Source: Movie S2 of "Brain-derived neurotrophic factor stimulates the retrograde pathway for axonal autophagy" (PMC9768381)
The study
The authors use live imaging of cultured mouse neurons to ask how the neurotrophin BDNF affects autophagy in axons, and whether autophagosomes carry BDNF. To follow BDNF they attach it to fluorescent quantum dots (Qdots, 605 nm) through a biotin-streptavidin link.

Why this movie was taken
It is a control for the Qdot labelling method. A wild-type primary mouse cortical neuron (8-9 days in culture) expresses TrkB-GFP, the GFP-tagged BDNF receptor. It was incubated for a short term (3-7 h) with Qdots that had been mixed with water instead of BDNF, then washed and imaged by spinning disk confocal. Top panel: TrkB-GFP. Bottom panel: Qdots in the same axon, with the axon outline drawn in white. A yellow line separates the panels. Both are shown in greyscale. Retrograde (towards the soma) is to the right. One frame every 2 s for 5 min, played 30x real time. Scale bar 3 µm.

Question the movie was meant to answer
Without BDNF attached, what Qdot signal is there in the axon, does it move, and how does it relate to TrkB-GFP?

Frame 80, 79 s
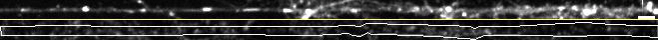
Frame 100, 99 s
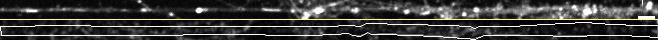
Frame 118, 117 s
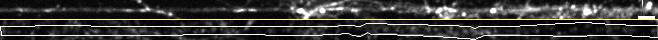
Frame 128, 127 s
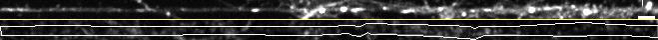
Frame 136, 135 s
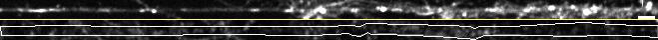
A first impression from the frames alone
Two large TrkB organelles slow or stop at nearly the same places about 90 s apart. Seen: the probable leader stalls just before the small fixed punctum (about 77-84 s), lingers beside that punctum (to about 96 s), halts again about 2 µm further on (about 99-108 s) and ends in the bright cluster. The later large distal organelle stops near the first place (about 170-172 s), lies beside the same punctum (about 176-183 s), halts about 2 µm beyond it (about 188-190 s) and also ends in the cluster (by 225 s). Smaller elongated carriers run through the same stretch. The earlier summary treated stopping as organelle-specific; this repeated itinerary suggests that local sites also matter, perhaps selectively for bulky cargo. Inference: microtubule ends, en passant boutons, ER or mitochondria, or a narrow lumen could make such sites. With only two organelles, coincidence is possible.

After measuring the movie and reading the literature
Two bulky axon organelles stop at similar spots
Two large receptor-carrying organelles travelling one after the other along a nerve fibre halted at two of the same spots, but their longest halts did not match and two organelles in one fibre are too few to show that the spots themselves cause stopping.

What cannot be settled comes first: no marker identifies a site, and only two organelles in one axon were compared, so the cause is untested.

Two large round TrkB-GFP organelles move towards the soma through the same crowded stretch about 80-90 s apart, both in steps. I tracked both at the true sampling of one image per 2 s, since nearly every file frame is doubled. The leader rests at x448.2 (8 s), x466.0 (6 s) and x476.1 (10 s). The follower rests at x447.9 (2 s), x461.1 (6 s) and x475.6 (2 s). Two of these positions agree within 0.1 µm and the field did not drift. So two of the follower's five pause sites are truly shared.

The itinerary is less alike than described. At the fixed punctum the organelles rest on opposite sides, 0.86 µm apart. The follower's matches at 448 and 476 are each a single 2 s interval. Its longest halts, 12 s at x435 and 14 s at x553, are places where the leader does not pause. The leader reaches the cluster edge and becomes inseparable from it; the follower also joins it.

Is this more than chance? At 2 px, two matches compare with 0.8-0.9 expected (p=0.17-0.21); at 5 px, three with 1.9 (p=0.20-0.29). At 1 px it is marginal, p=0.035-0.061, and a statistic chosen after seeing the data gives 0.02-0.05. With pauses of at least 4 s none match within 3 px, and sliding the dwell maps shows no peak at true alignment. The test would detect three tightly shared sites, but two only 35% of the time. Other carriers' pauses are not enriched at these positions; some do pause near them, which argues against selectivity for bulky cargo.

I scored all three companion movies. None shows sharing above chance at 2 px. Close single pairs exist in S1 and S4, and pooled long pauses with the main movie are marginal at 1 px only (p=0.046); S3 adds none at that setting.

The paper's Figure 4A prints this movie's kymograph, so the stops are visible but not scored. Shared stop sites are established elsewhere: TrkB amphisomes at boutons, synaptic cargo above simulated chance, vesicle precursors at microtubule ends and late endosomes on mitochondria. The observation is partly right, its cause cannot be told, and the general idea is known.

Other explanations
(1) Local stop sites such as microtubule ends, boutons or mitochondria: known in other axons; marginal 1 px matches here; no marker. About 35%.
(2) Steric or tethering effect of the fixed punctum at x464: 2 of 2 organelles stop within 3 px of it, for 6 s each, but on opposite sides. About 15%; overlaps with (1).
(3) Sites selective for bulky cargo: against it, small carriers also pause briefly near 440-464 and 477, and A passes B's longest sites. Carriers that pass without stopping were not counted. About 5%.
(4) Artefact: drift is excluded; repeated frames inflate the frame count of a stop, not its position; the static bright patch at x440-455 could pull the 448 centroids slightly (inference). About 5% as a full explanation.

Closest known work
Nearest, PMC6884526 (opened): SIPA1L2/LC3b amphisomes that carry TrkB move retrogradely and stop preferentially at Synaptotagmin-labelled boutons; same kind of cargo and behaviour, but with a marker, many stops, and rat hippocampal neurons. What is left as new: only that two successive bulky TrkB organelles stop at two matching positions in one cortical axon, with no site identified.
PMC3103415 (opened): several PTVs (and STVs) pause at the same axonal sites one after another; STV-PTV sharing exceeds simulated chance. Same phenomenon and logic of test, different cargo.
PMC7873188 (opened): synaptic vesicle precursors in C. elegans pause or pass at the same x position, assigned to microtubule ends; different organism and cargo.
PMC6333918 (opened): Rab7a late endosomes pause on mitochondria in retinal axons.
PMC9008462 (opened): retrograde BDNF-Qdots move with pauses; passages read do not address shared sites.
PMC11544082 (abstract only): signalling endosomes accumulate at the distal node of Ranvier in vivo.

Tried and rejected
Dwell-overlap versus shift: no peak at zero; best at 12-13 px. Long pauses only: no match within 3 px. Enrichment of other carriers' pauses at the sites: none.
S1, 9 tracks, 2 px: 1 shared pair versus 2.1 (min 2 s, p=0.90); 1 versus 0.3 (min 4 s, p=0.26); min 4 s at 5 px 3 versus 0.75, p=0.035; excluding x>340, 2 versus 0.27, p=0.040.
S4, 6 tracks, 2 px: 4 versus 3.7 (p=0.52); 2 versus 0.8 (p=0.20).
S3, 5 tracks, 2 px: 6 versus 2.9 (p=0.09); 1 versus 1.5 (p=0.77).
Automatic linking of S4 made false tracks; S3 and S4 were tracked with hand-set waypoints and track identity at crossings there is uncertain.

